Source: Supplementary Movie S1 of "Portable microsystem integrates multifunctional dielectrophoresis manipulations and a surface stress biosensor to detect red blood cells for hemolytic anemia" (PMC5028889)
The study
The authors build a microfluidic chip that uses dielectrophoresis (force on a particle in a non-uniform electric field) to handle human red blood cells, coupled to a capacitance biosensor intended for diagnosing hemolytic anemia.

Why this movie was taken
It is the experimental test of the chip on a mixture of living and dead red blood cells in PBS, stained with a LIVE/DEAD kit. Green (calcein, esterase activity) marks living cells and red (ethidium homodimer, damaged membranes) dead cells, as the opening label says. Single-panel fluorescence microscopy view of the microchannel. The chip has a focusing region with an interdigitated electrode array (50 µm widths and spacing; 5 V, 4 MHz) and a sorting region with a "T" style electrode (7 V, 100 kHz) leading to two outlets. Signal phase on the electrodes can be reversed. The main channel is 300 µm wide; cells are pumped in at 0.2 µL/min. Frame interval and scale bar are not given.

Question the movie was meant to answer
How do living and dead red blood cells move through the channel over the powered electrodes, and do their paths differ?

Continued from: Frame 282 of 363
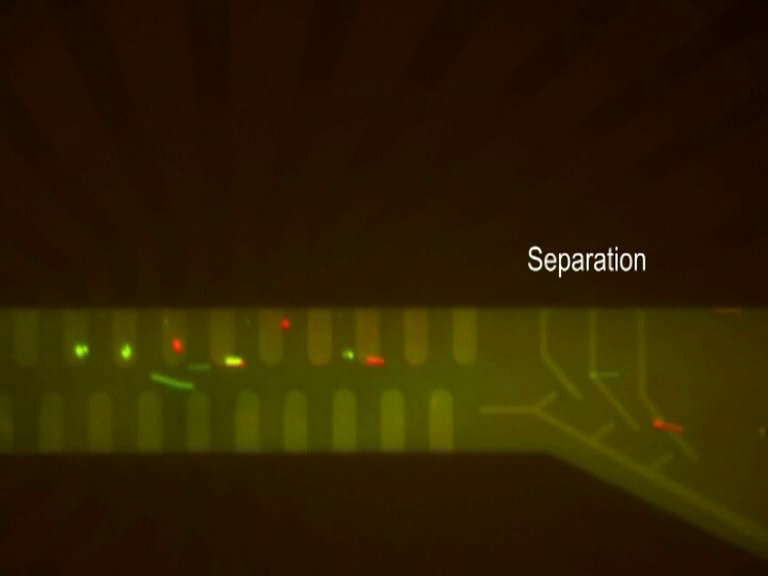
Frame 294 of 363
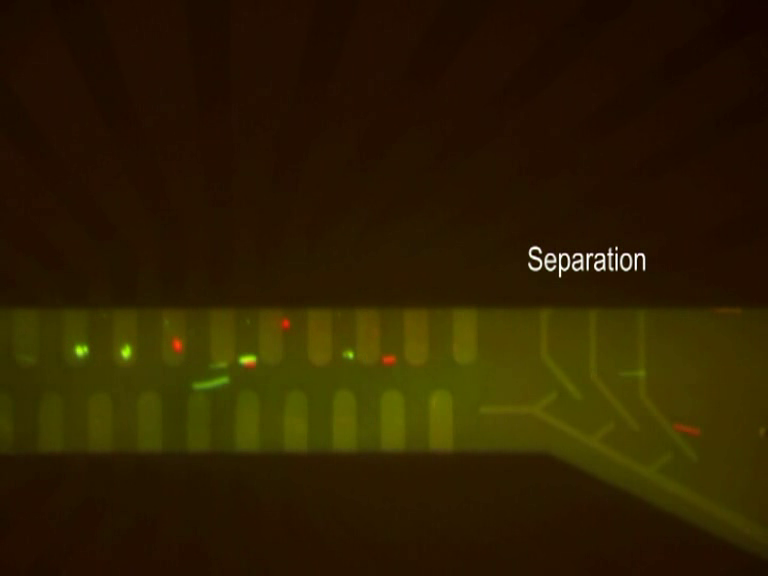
The sorter holds the two cell types on different routes while their speeds stay close. The faint living cell runs level across the upright arm of the third angled electrode, where the dead cell was already well below and falling. Their traces are almost equally long, but the dead cell's begins slightly upstream of where its last one ended, so its net progress is smaller; it may have been held briefly at that electrode. Local flow and field therefore probably set speed more than viability does. The dead cell keeps sinking gently just beyond that electrode, and its trace is now even rather than brightest over metal. That ties the bright spots to the electrodes, without separating braking from reflection.

In the array, the living cell in the central gap swings back up and draws level with its slower neighbour near the tips. In the calcein–ethidium pair, the ethidium part has moved from in front to more squarely beneath, as expected if two attached cells are still turning. The upper-row dead cell slows just past an electrode tip.

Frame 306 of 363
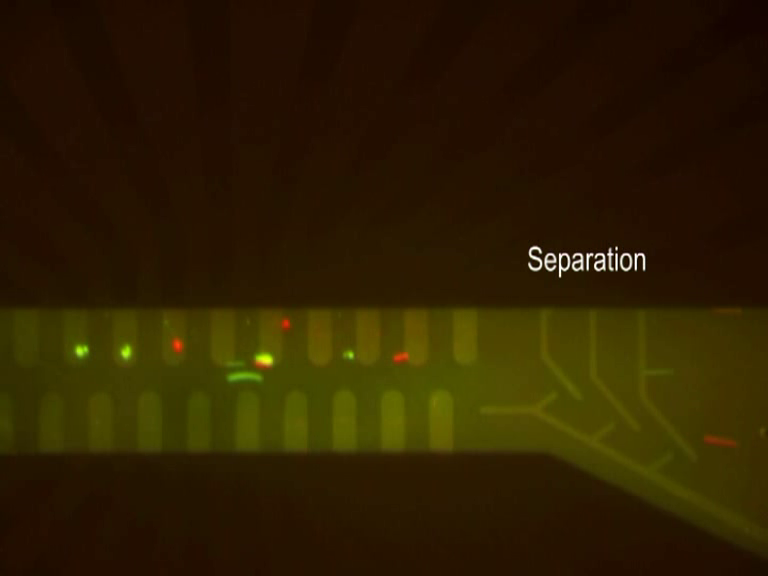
The sorter keeps widening the gap between the two types. Clear of the last angled electrode, the dead cell speeds up and drops farther toward the lower outlet, covering about a quarter more distance than the faint living cell, which stays level just past the third electrode's upright arm. The dead cell may have been slowed at that electrode and then released. Its continued fall beyond the metal suggests flow toward the outlet now carries it along the route the sorter set.

In the array, the living cell in the central gap arches over and pulls alongside its neighbour, moving about twice as far. It crests opposite a lower electrode tip, which fits repulsion there, but its last low point was also near a lower tip, so the field pattern must be more complex. The calcein–ethidium pair creeps toward the next upper tip with its arrangement little changed, so turning has no strong new support. The upper-row dead cell rises slightly between electrodes, still slow.

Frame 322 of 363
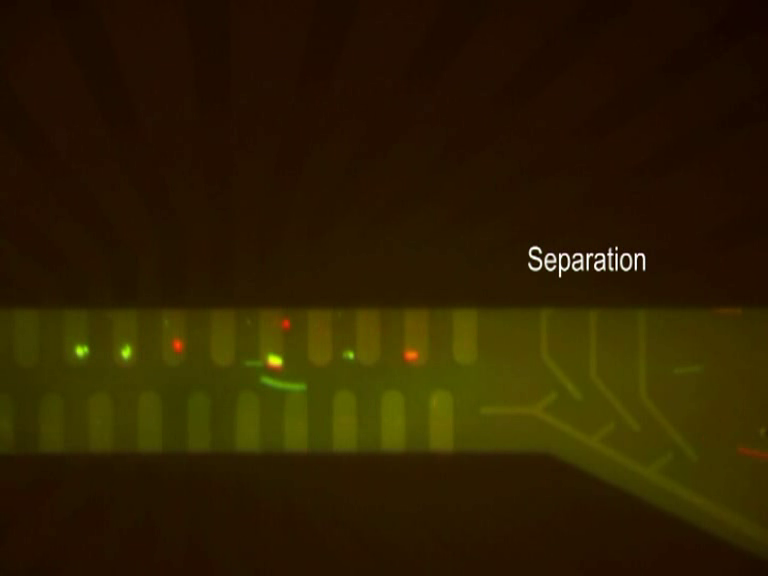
The sorter is completing opposite routes for the two types: the faint living cell, level since the first angled electrode, now tilts up toward the upper outlet side, while the dead cell leaves view still falling. The living cell starts rising beyond the last metal, as the bright living cell did, so the diverging flow probably carries it outward once the field has set its side. It entered higher than this dead cell, but the bright living cell entered slightly lower than the dead cells it was compared with and still went up, so depth is the larger unknown. The two now cover similar distances.

In the array, the living cell in the central gap dives beneath the calcein–ethidium pair and overtakes it, again moving about twice as far as its neighbour near the tips. It levels off low opposite a lower tip, having crested at the previous one. A swing spanning two electrodes suggests that neighbouring electrodes do not act alike, perhaps because of their phases. The pair creeps under its tip with the ethidium part still below, so it shows no further turning. The upper-row dead cell, now over metal, also barely advances.

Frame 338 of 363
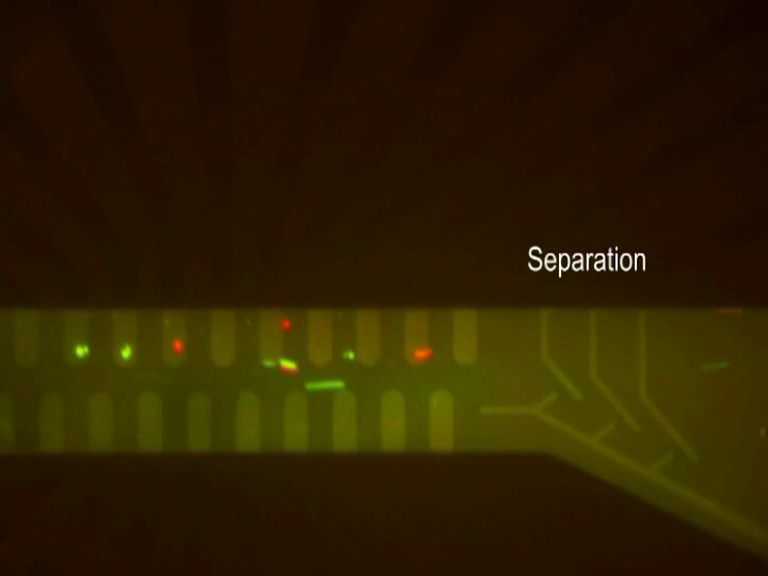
The focusing field is again braking and releasing cells at the same upper electrode tip. The calcein–ethidium pair, nearly stalled there before, now slides clear as a downward streak with its ethidium part still beneath. The slow living cell behind it reaches that tip and its trace shortens by about a third. Two successive arrivals slowing at one spot suggest local field, perhaps with slower flow near a wall, sets their pace more than viability does. The upper-row dead cell likewise lengthens its trace as it bends upward at the trailing edge of its electrode.

The living cell in the central gap has bottomed out and begins a very slight rise toward the next lower tip, still advancing nearly three times as far as the pair. That fits a swing spanning two electrodes, but it has yet to crest.

In the sorter, the faint living cell keeps climbing gently toward the upper outlet side with no metal nearby, consistent with diverging flow now carrying it. Its upper route is therefore more secure, with its depth in the channel still unknown.

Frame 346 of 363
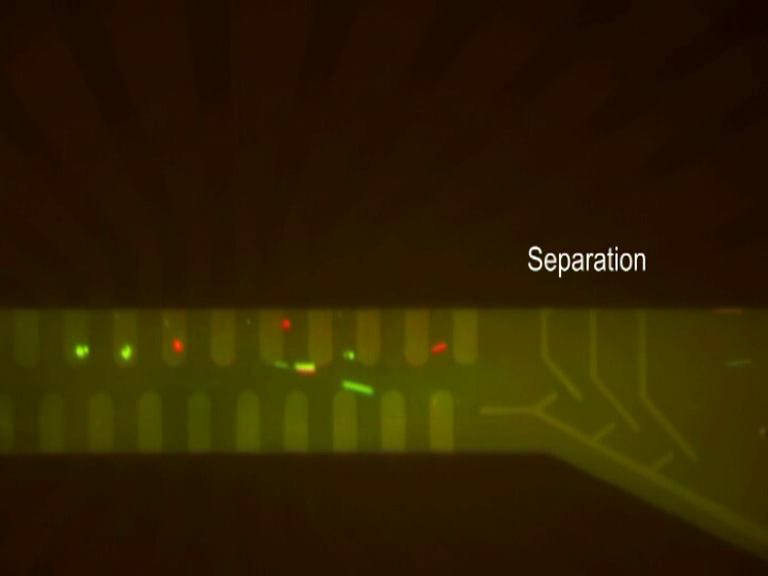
The focusing field keeps bending the paths of living and dead cells as they pass successive electrode tips. The living cell in the central gap has now crested: its slight rise ended opposite a lower tip, and its new trace begins there and falls toward the space beyond. Its crests and low points have alternated from one lower tip to the next since it entered the gap, a swing spanning two electrodes. Two earlier dead cells crested and dipped at the same tips, with swings of similar size and the same shallow crest here. Neighbouring electrodes therefore act unlike each other, perhaps through their phases, and they move both types alike. The upper-row dead cell has left its electrode and climbs into the space beyond, as it did between earlier electrodes.

The calcein–ethidium pair stops sinking and runs level between two upper tips, with the ethidium part still beneath, so two attached cells seem to travel without turning. The central cell advances about twice as far as the pair.

In the sorter, the faint living cell continues gently toward the upper outlet side, extending its established route.

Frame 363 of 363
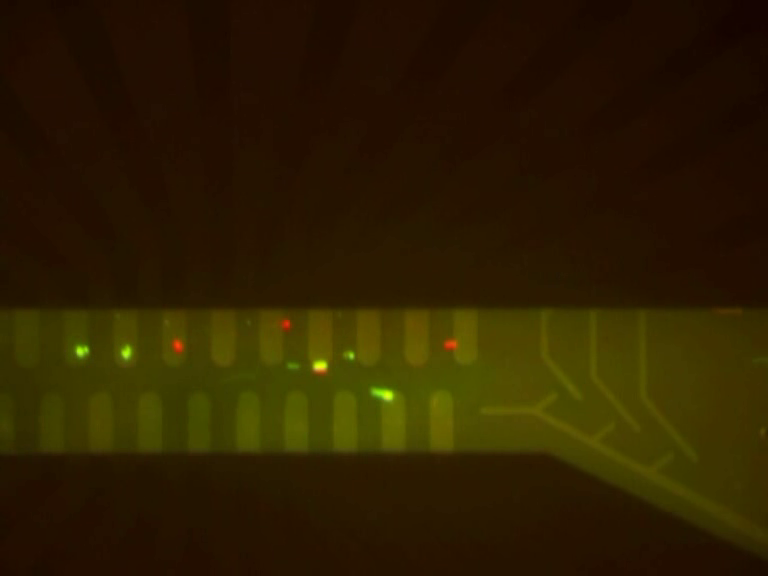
The faint living cell is leaving view still on its gentle upward course, completing the upper route. In the movie overall, living cells followed through the sorter stayed level or rose, while dead cells fell toward the lower outlet. The entry heights of the two types overlapped, so this supports stronger repulsion of intact membranes at 100 kHz, although depth was not controlled.

In the array, the central living cell falls from its crest to the next lower tip, again fitting a swing spanning two electrodes. Its trace, and that of the calcein–ethidium pair running level at its own tip, shorten by about a quarter and grow brighter. The dead cell levelling off at the last upper electrode and the slow living cell near the upper tips hardly change. The fixed cells are as bright as before, so the exposure has not shortened; local braking at the tips is the likelier cause for the two that slowed. The central trace's bright leading end fits slowing at the tip, though metal may also reflect its light. The pair and this dead cell never reach the sorter, so their routes remain untested.

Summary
Human red blood cells are carried by flow through electric fields that push on them according to membrane integrity. In conductive PBS at 100 kHz, an intact membrane is expected to exclude current and give strong repulsion from high field, and a leaky membrane weaker repulsion.

In the focusing array, calcein-labelled living cells and ethidium-labelled dead cells weave alike. In the central gap, one living and two dead cells crest and dip at the same lower electrode tips, with a shared period of two electrodes (about 200 µm) and similar swings. Some cells of both types stay near the upper tips or cross the lower ones, so focusing is incomplete.

In the sorter, a dead cell that probably left the array at frame 54 falls by frames 66–114, while a very faint living cell low in the sorter runs level and then climbs in frames 66–90. Two living cells enter around frames 76–90, hold nearly level through frame 162, and head toward the upper outlet by frame 186. A dead cell just ahead of them falls from frame 114, another by frames 222–234, and a later one during frames 258–322, while a last faint living cell stays level, then rises through frame 363. Speed varies with position and, probably, depth, and several dead-cell tracks have unseen gaps, so direction separates the types more reliably.

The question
Yes for direction, within a small sample. Living and dead cells share wavering paths in the focusing array, then diverge in the sorter. All four living cells followed there stay level or rise; all four dead cells descend. Entry height does not explain this: the bright living cell entered slightly lower than any of the dead cells, and the first dead cell probably left the array level with the two faint living cells that later rose. In frames 66–90, a living and a dead cell pass nearly the same spot and turn opposite ways.

This fits stronger repulsion of intact membranes, but the movie does not prove that mechanism. Few cells pass, depth is unknown, and there is no field-off or phase-reversed comparison. Cells leave view before their final outlets, so sorting efficiency cannot be measured.

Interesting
Leaky cells should feel less force if PBS has filled them, yet in the array dead cells swing about as widely as living ones. Dead cells may keep enough electrical contrast at 4 MHz, or heated fluid may stir both types alike (low confidence). Simulations find such electrothermal flow more pronounced in conductive media, dragging particles along (PMC10971919). Tracking beads of known polarisability, and repeating at several voltages, would separate the two: dielectrophoretic motion should grow with voltage squared and electrothermal flow with its fourth power.

A compact calcein–ethidium unit travels together, carrying both dyes from about frame 126 to 363. It is probably a living cell attached to a dead one, since the ethidium part rolls from above the calcein to below it between frames 258 and 270, but a partly leaky cell is possible (moderate confidence). Higher magnification with brief exposures would tell, and annexin V would show whether exposed phosphatidylserine accompanies adhesion.

Three living and two dead cells stay fixed among the upper electrodes from frame 54 to 363. The living ones keep about 90% or more of their calcein signal and gain no ethidium, so prolonged field exposure has not grossly permeabilised them, if the field is on there (moderate confidence). Adhesion seems likelier than trapping. Switching the field off and coating the surface would separate these.

Dead cells are clearly ethidium-positive although mature red cells lack a nucleus. The dye may bind residual RNA or other contents, or some cells may be reticulocytes or leukocytes (low confidence). RNase treatment, with CD71 and CD45 staining, would test this.

